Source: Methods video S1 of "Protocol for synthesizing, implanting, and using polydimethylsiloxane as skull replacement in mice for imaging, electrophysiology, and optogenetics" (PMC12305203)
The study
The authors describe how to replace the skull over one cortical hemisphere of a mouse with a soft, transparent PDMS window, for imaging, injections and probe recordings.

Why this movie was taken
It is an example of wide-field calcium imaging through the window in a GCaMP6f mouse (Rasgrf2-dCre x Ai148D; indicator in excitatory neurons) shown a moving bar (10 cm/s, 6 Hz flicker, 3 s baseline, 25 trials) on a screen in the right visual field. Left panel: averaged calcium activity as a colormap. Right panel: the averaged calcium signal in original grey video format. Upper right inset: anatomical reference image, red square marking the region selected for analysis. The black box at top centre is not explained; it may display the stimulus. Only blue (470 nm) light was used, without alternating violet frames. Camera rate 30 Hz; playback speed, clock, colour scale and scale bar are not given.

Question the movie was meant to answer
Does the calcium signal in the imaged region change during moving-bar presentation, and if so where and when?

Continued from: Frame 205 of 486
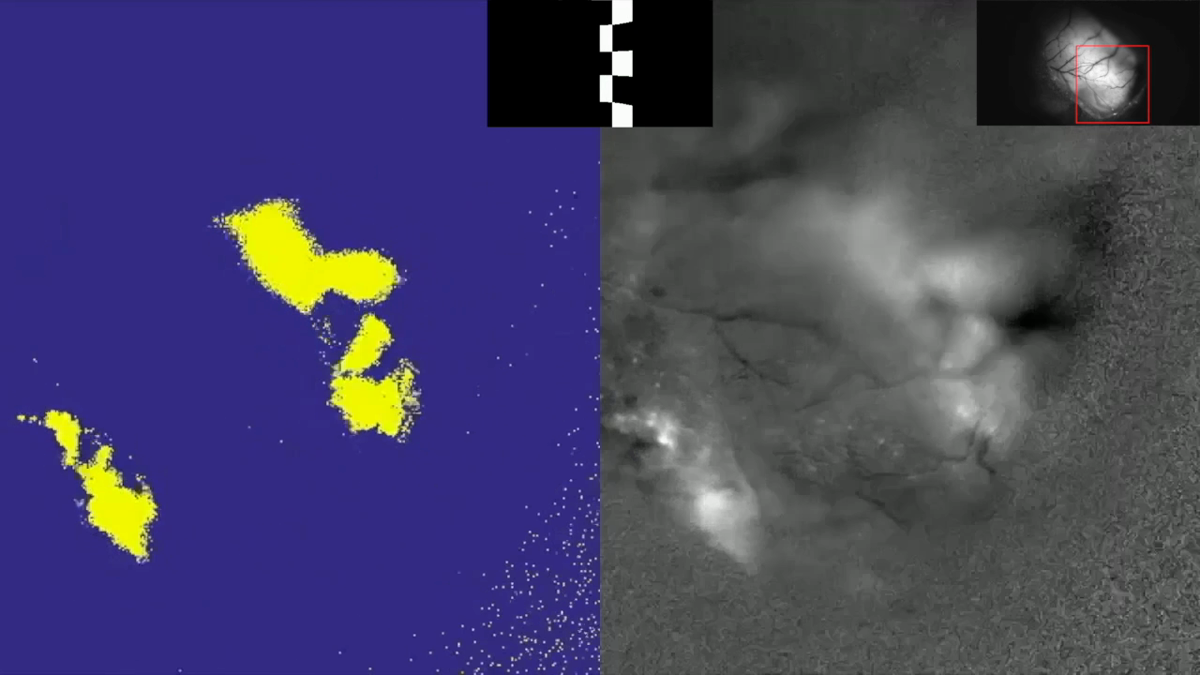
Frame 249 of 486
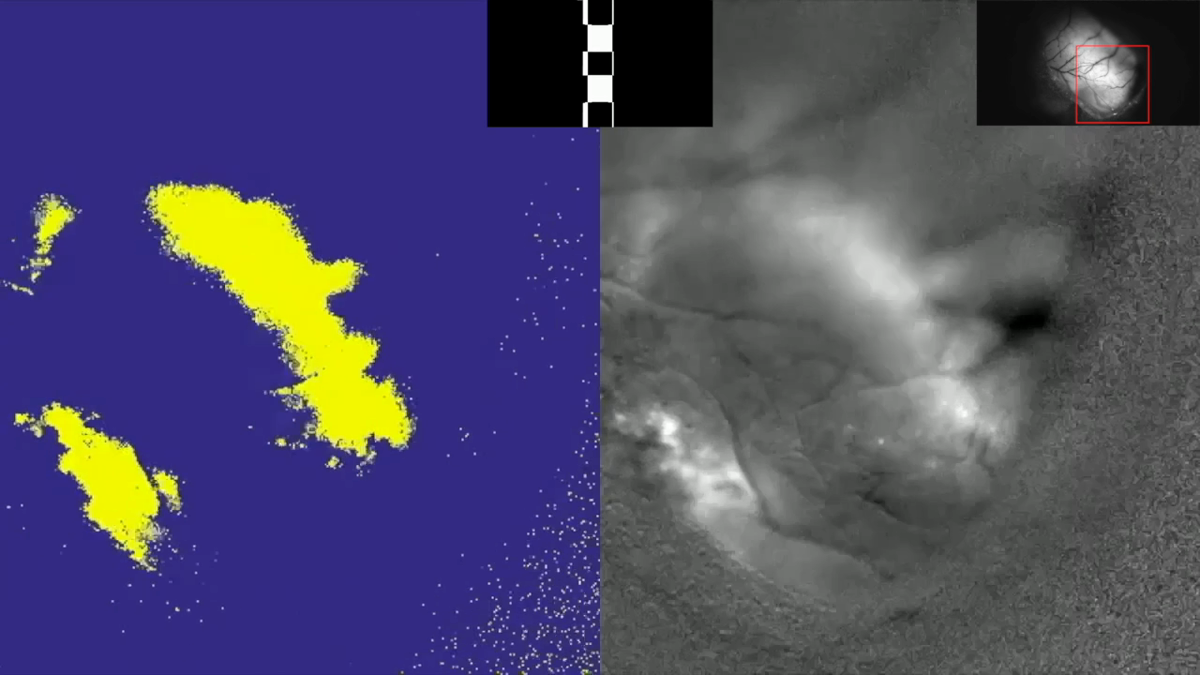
The excitatory populations mount a third response while the bar is still mid-box. The signal first bottoms out, with the arm and upper patch almost below threshold. The lower lobe and distant elongated patch then recover, while the arm stays a thin, weak band until its GCaMP6f signal surges over the last few frames and joins the lower lobe.

Movement cannot explain the whole dip. When vessel outlines soften midway, the lower lobe has already recovered but the upper cortex is still weak, so part of that loss was probably neuronal, more than my last note allowed.

Activity does not return to the same place: the arm reaches farther from the window margin, whereas the part beside the dark spot returns only as a spur. A retinotopic shift fits the bar's small advance, though local inhibition or absorption near the spot could contribute.

A small site beyond the arm also crosses threshold, perhaps another responsive area. Its thin tail and the newly sharp vessel edges suggest that movement shapes some of this surge.

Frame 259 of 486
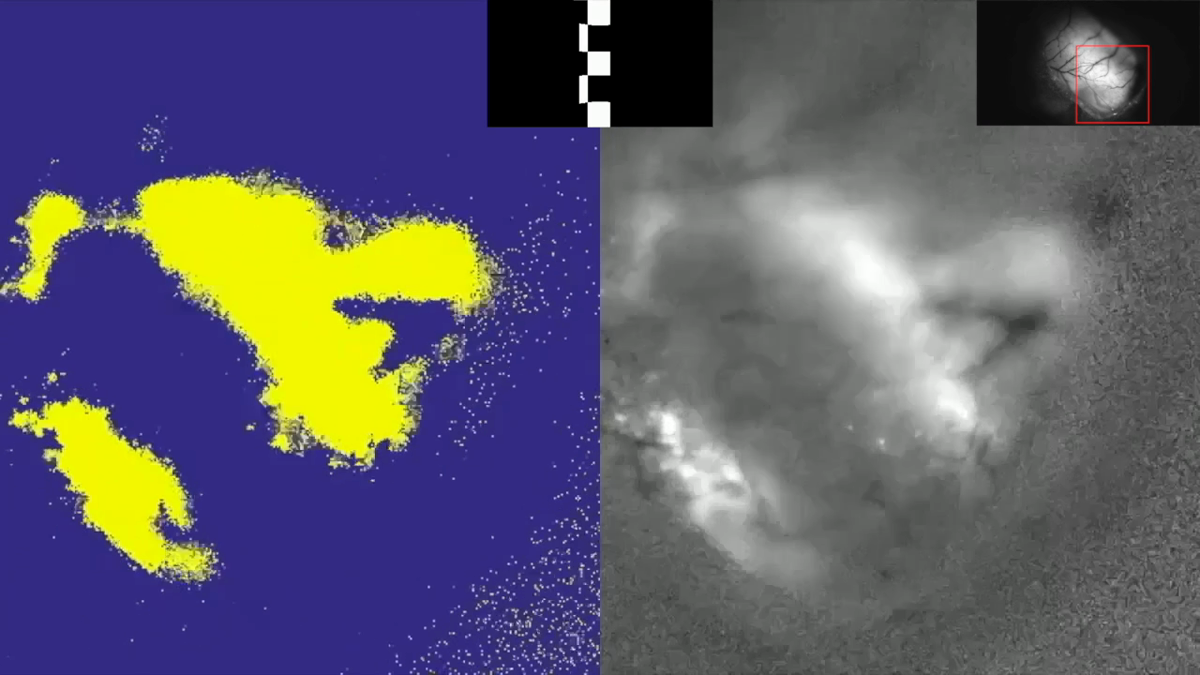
The excitatory populations extend their third response into the upper patch's margin side, which lagged behind the arm and lower lobe. GCaMP6f signal there first crosses threshold as an isolated area nearer the margin, then fills back to the spur beside the dark spot. Activity therefore does return there, only later, so the response does not simply leave the margin as its inner front advances.

The early rise is gradual while vessel outlines remain visible, and neither the margin nor quiet cortex brightens with it, so it is probably neuronal. The checks reverse at the start, middle and end of these frames, at the same steady pace as before, so a reversal does not explain why the rise comes now. The elongated patch also gains a foot over these frames.

The final two frames differ: the arm, both lobes and the margin side broaden together as vessel outlines fade, the dark spot shrinks and lightens, and the window margin brightens. Returning brain position probably amplifies this surge. Such fast lightening favours vessel displacement over blood volume for much of the spot's change. The bridge to the small site beyond the arm is thin, so their connection remains uncertain.

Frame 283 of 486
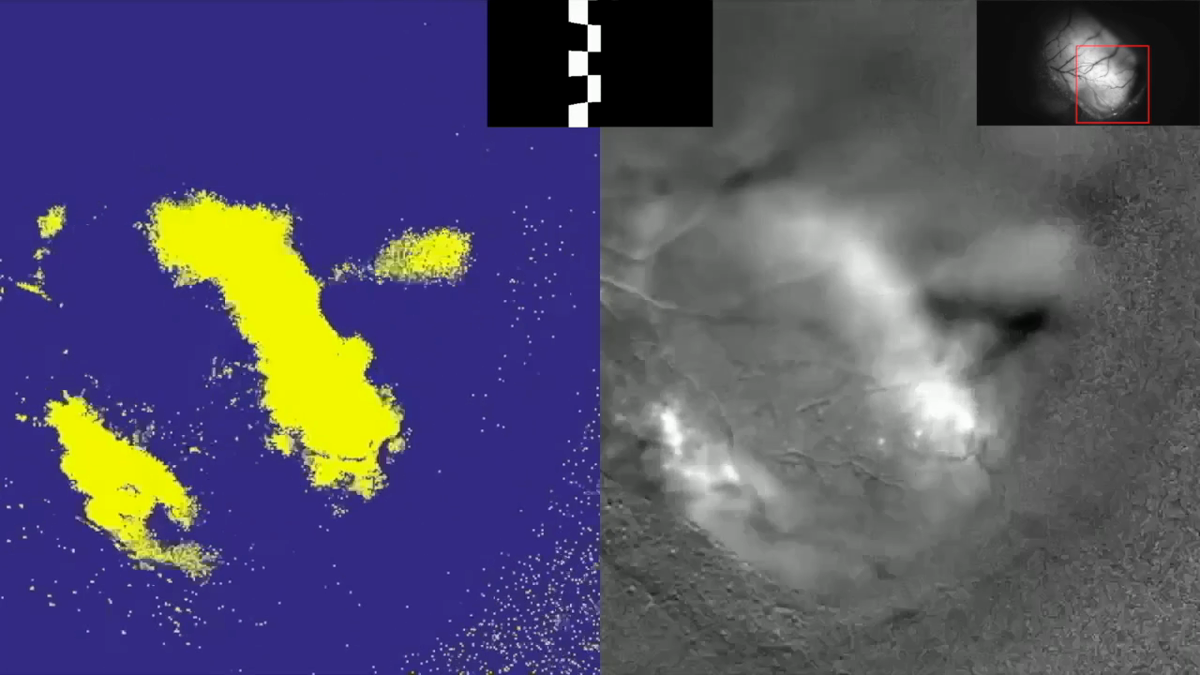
The excitatory populations carry their third response to a broad peak, then lose much of it within about eight frames while the checkered bar advances only slightly. GCaMP6f signal first fills in along the window margin, joining the upper patch to the lower lobe and enclosing the dark spot. That growth begins while vessel outlines are faint, so rising neuronal calcium is its likeliest source.

The top of the peak is less secure. Vessels are already sharp, thin traces cross the map, and the glow spills toward the margin, so movement or field-wide brightening probably inflates it. Sharp vessels therefore do not always accompany loss of signal; the direction of displacement probably matters.

The withdrawal is uneven: the margin side shrinks to an isolated remnant, while the arm and lower lobe stay joined and bright, and the elongated patch thins at its foot. Uniform dimming alone could strip weaker areas first. The dark spot's rapid deepening again favours vessel displacement, although local absorption or genuine neuronal decay may contribute.

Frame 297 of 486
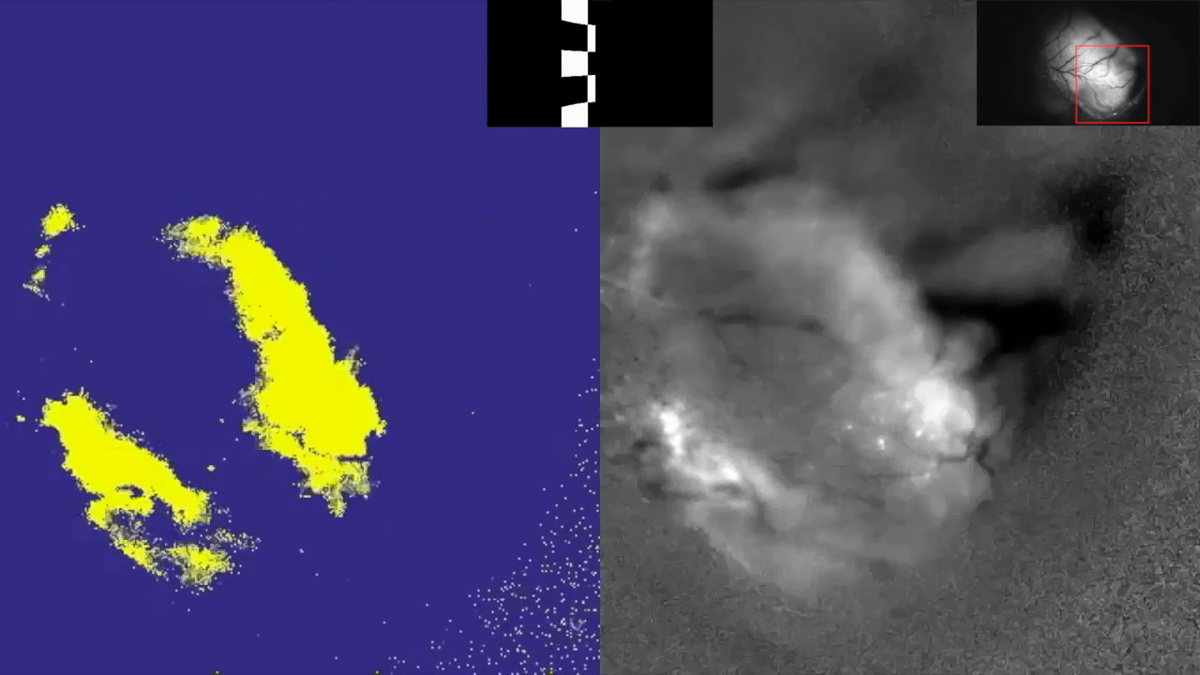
The excitatory populations continue to withdraw from the upper cortex, but the response lasts longer in the lower lobe and elongated patch. The margin-side remnant fades within about five frames and the arm thins more gradually. Meanwhile, the lower lobe and the elongated patch's foot reach toward each other through a faint arc of GCaMP6f signal, which is lost in the last few frames as the arm's tip recedes too. Weak shared activity is plausible, but tissue this close to threshold does not establish a connection between areas.

Vessel outlines soften early while the upper loss continues, so neuronal decay probably contributes. The small site beyond the arm persists as its adjoining vessel-like trace disappears, strengthening the case that the site itself is active.

The dark spot nevertheless widens and deepens, and another darkens nearer the margin. I therefore leaned too heavily on displacement before: increased blood absorption after activity now seems a stronger contributor, and it may hide remaining calcium signal there.

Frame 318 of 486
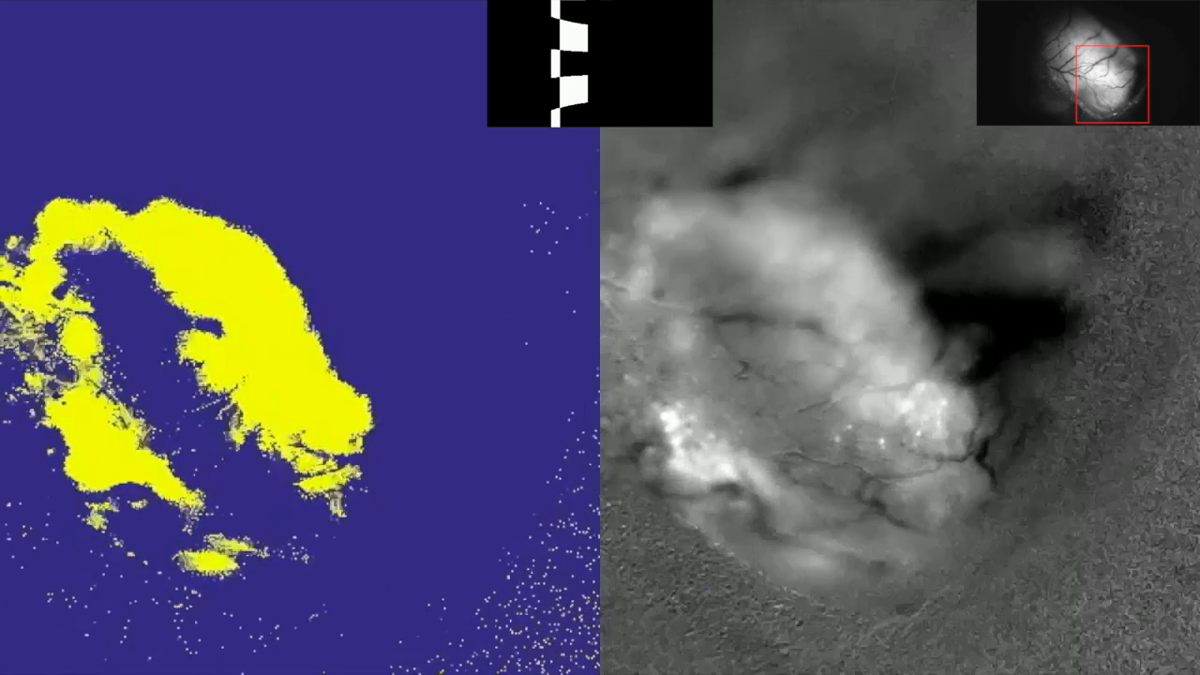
The excitatory populations mount a fourth response with the bar still mid-box, and this one favours the cortex farther from the window margin. The arm first thins, then broadens within a few frames, while the lower lobe gains only a spur toward the quiet centre. The small site beyond the arm grows and joins it, and new patches link that site to the elongated patch, making a nearly closed ring of GCaMP6f signal.

Movement confounds the start: vessels sharpen twice, and on the second occasion vessel-shaped traces streak the map just as the arm surges. The broad bridge and new patches persist once those outlines soften, so neuronal calcium probably dominates, and the join I called thin now looks more like shared activity.

The upper patch's margin side does not return. That revives a retinotopic shift away from the margin as the bar advances, but the dark spot there stays deep, so blood absorption could mask remaining activity. The ring probably spans several visual areas; without a map, their borders remain unknown.

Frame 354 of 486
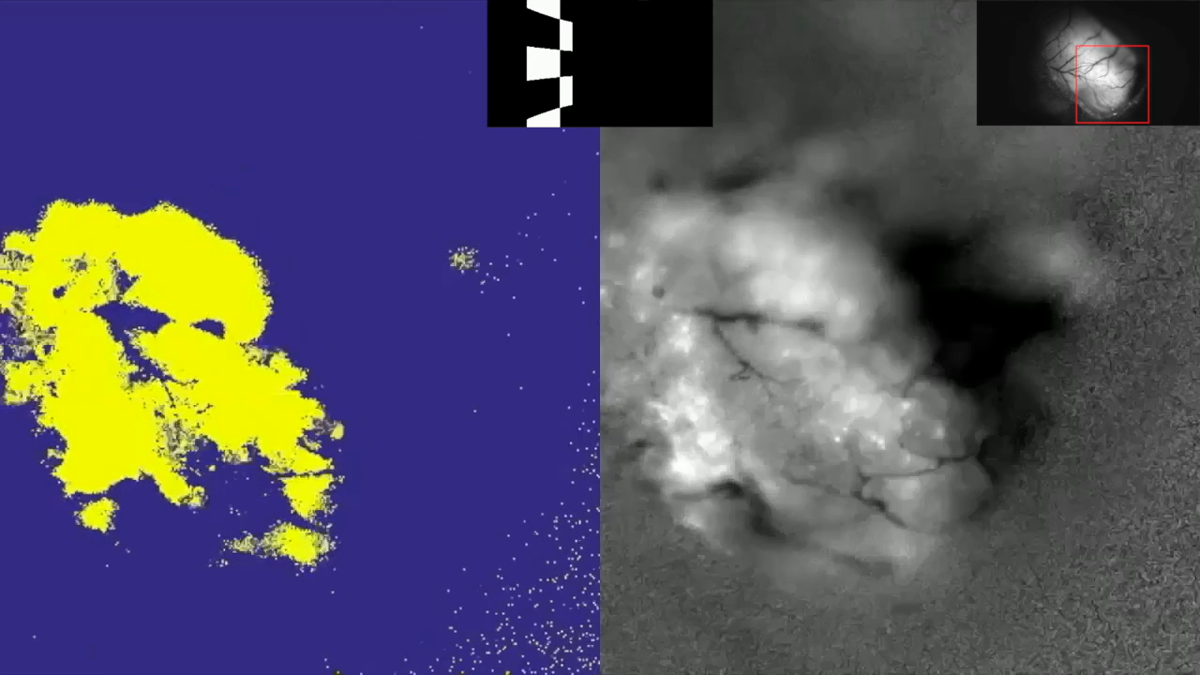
The excitatory populations now shift their fourth response inward, so the ring fills as its margin side retreats. The elongated patch broadens toward the quiet centre first, then the lower lobe extends to meet it. The centre is fullest just before the end of the interval, when quiet cortex and the margin brighten too, so part of that brief peak is field-wide; small gaps then reopen. Meanwhile the outer edges of the arm and lower lobe fall below threshold, leaving only a small island near the margin, and the lobe's brightest GCaMP6f signal moves from its tip toward its inner side.

Opposite changes on the two sides argue against uniform brightening, and the small beads barely move, so displacement cannot explain the shift. Retinotopy fits better: in mouse cortex the map of horizontal position reverses at the border between V1 and its lateral neighbour, with cells nearest the border seeing near the vertical meridian (PMC5218535). Activity can therefore converge there as a bar nears that meridian. Whether that border lies here is a guess.

The spreading dark spot may still hide signal at the outer edge. The remaining central gaps follow sharp vessels, so absorption probably divides a broader active region. Weak patches along the lower rim come and go, so I would not treat them as separate responses.

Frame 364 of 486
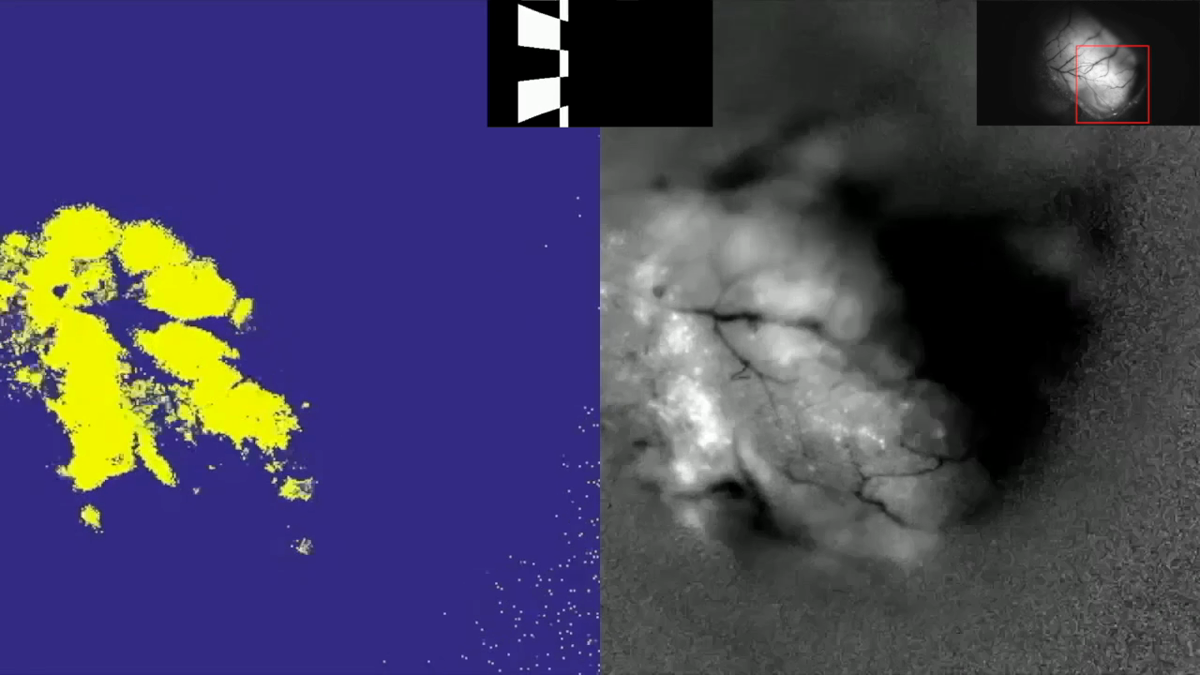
The excitatory populations now lose much of the fourth response, shrinking toward its strongest parts instead of continuing inward. The bridge between the elongated patch and lower lobe breaks up first, within about three frames, and the small island left near the window margin drops below threshold, leaving only a faint glow. The outer lobe and lower-rim patches then recede, and the arm splits into segments near the end. The elongated patch narrows but keeps its bright core.

The checks reverse three times at their usual pace, yet GCaMP6f signal keeps falling, so reversals alone do not renew drive. The bar has moved only slightly, so adaptation, inhibition or fading calcium could all contribute.

Not all of this loss need be neuronal. The dark spot spreads steadily toward the margin as branching vessels sharpen, while the small beads stay nearly in place. Increased blood absorption fits tissue that was active earlier, though the margin darkening also recalls movement. Because the arm splits partly along vessel-like lines, the new gaps probably do not mark borders between visual areas.

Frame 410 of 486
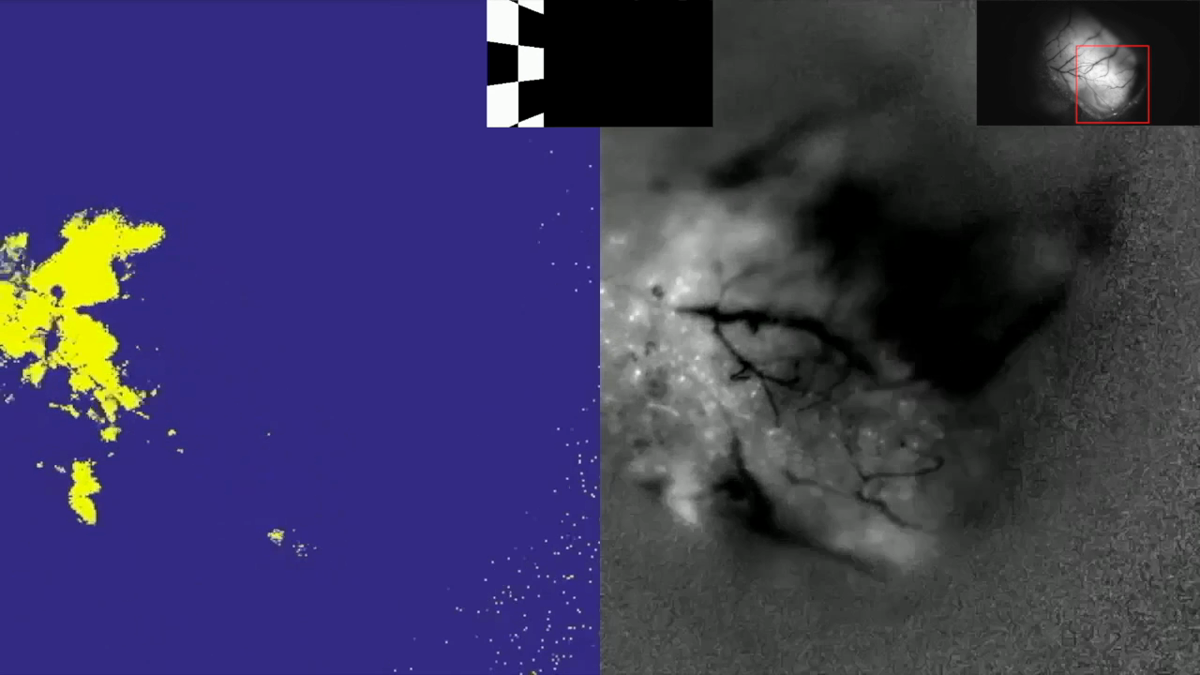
The excitatory populations mount a fifth response as the bar reaches the far edge of its path, then lose most of it. The signal keeps falling briefly before the arm refills, merges with the elongated patch and spreads inward. Almost all of this cortex had already responded earlier, so the response revisits the innermost tissue and recruits little that is new. The final collapse is steepest, leaving GCaMP6f signal mainly at the arm's inner base and the elongated patch's isolated foot, farthest from the window margin.

Across the last two responses, this inward retreat strengthens the retinotopic reading, though blood absorption may exaggerate it. The dark area lightens on its margin side while spreading inward over recently active cortex, which suits a delayed blood-volume rise better than fixed shadowing.

Vessels and beads sharpen abruptly in the final drop, so movement probably deepens it. The compact lower-rim patch persists through the peak, so I dismissed that area too quickly; it may be weakly responsive, although it crossed threshold as the nearby margin brightened.

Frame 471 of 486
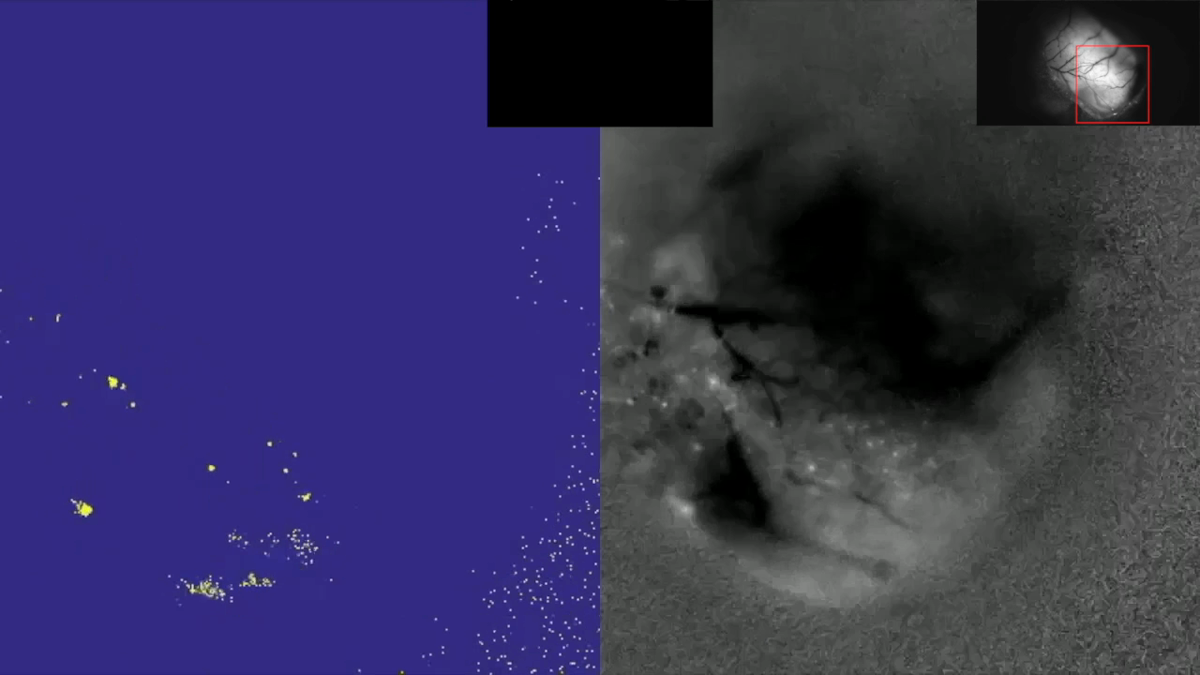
The excitatory populations give one last response as the bar leaves, then lose nearly all of it around the bar's disappearance. GCaMP6f signal first continues to fall, then recovers in the arm and elongated patch and extends as a diagonal band through the strip between the two original patches. It shrinks while a sliver of bar remains, and once the box is empty only the patch's foot and scattered points stay above threshold. Loss of visual drive followed by calcium clearance fits this ending.

The renewed spread does not undo the retinotopic reading. The band lies mostly where activity from the two sides had already met, in cortex that answered late in the bar's path, and the margin side stays silent. Why the signal rises again within that strip remains open; several visual areas or fluctuating drive may contribute.

The upper dark area lightens partly during the response, then spreads over recently active cortex. Lagging blood volume probably contributes, so this dimming need not mean neurons fell below baseline. The lower-rim signal is now grainy and outlasts the bar as the nearby margin brightens, so I trust it less as a neuronal response.

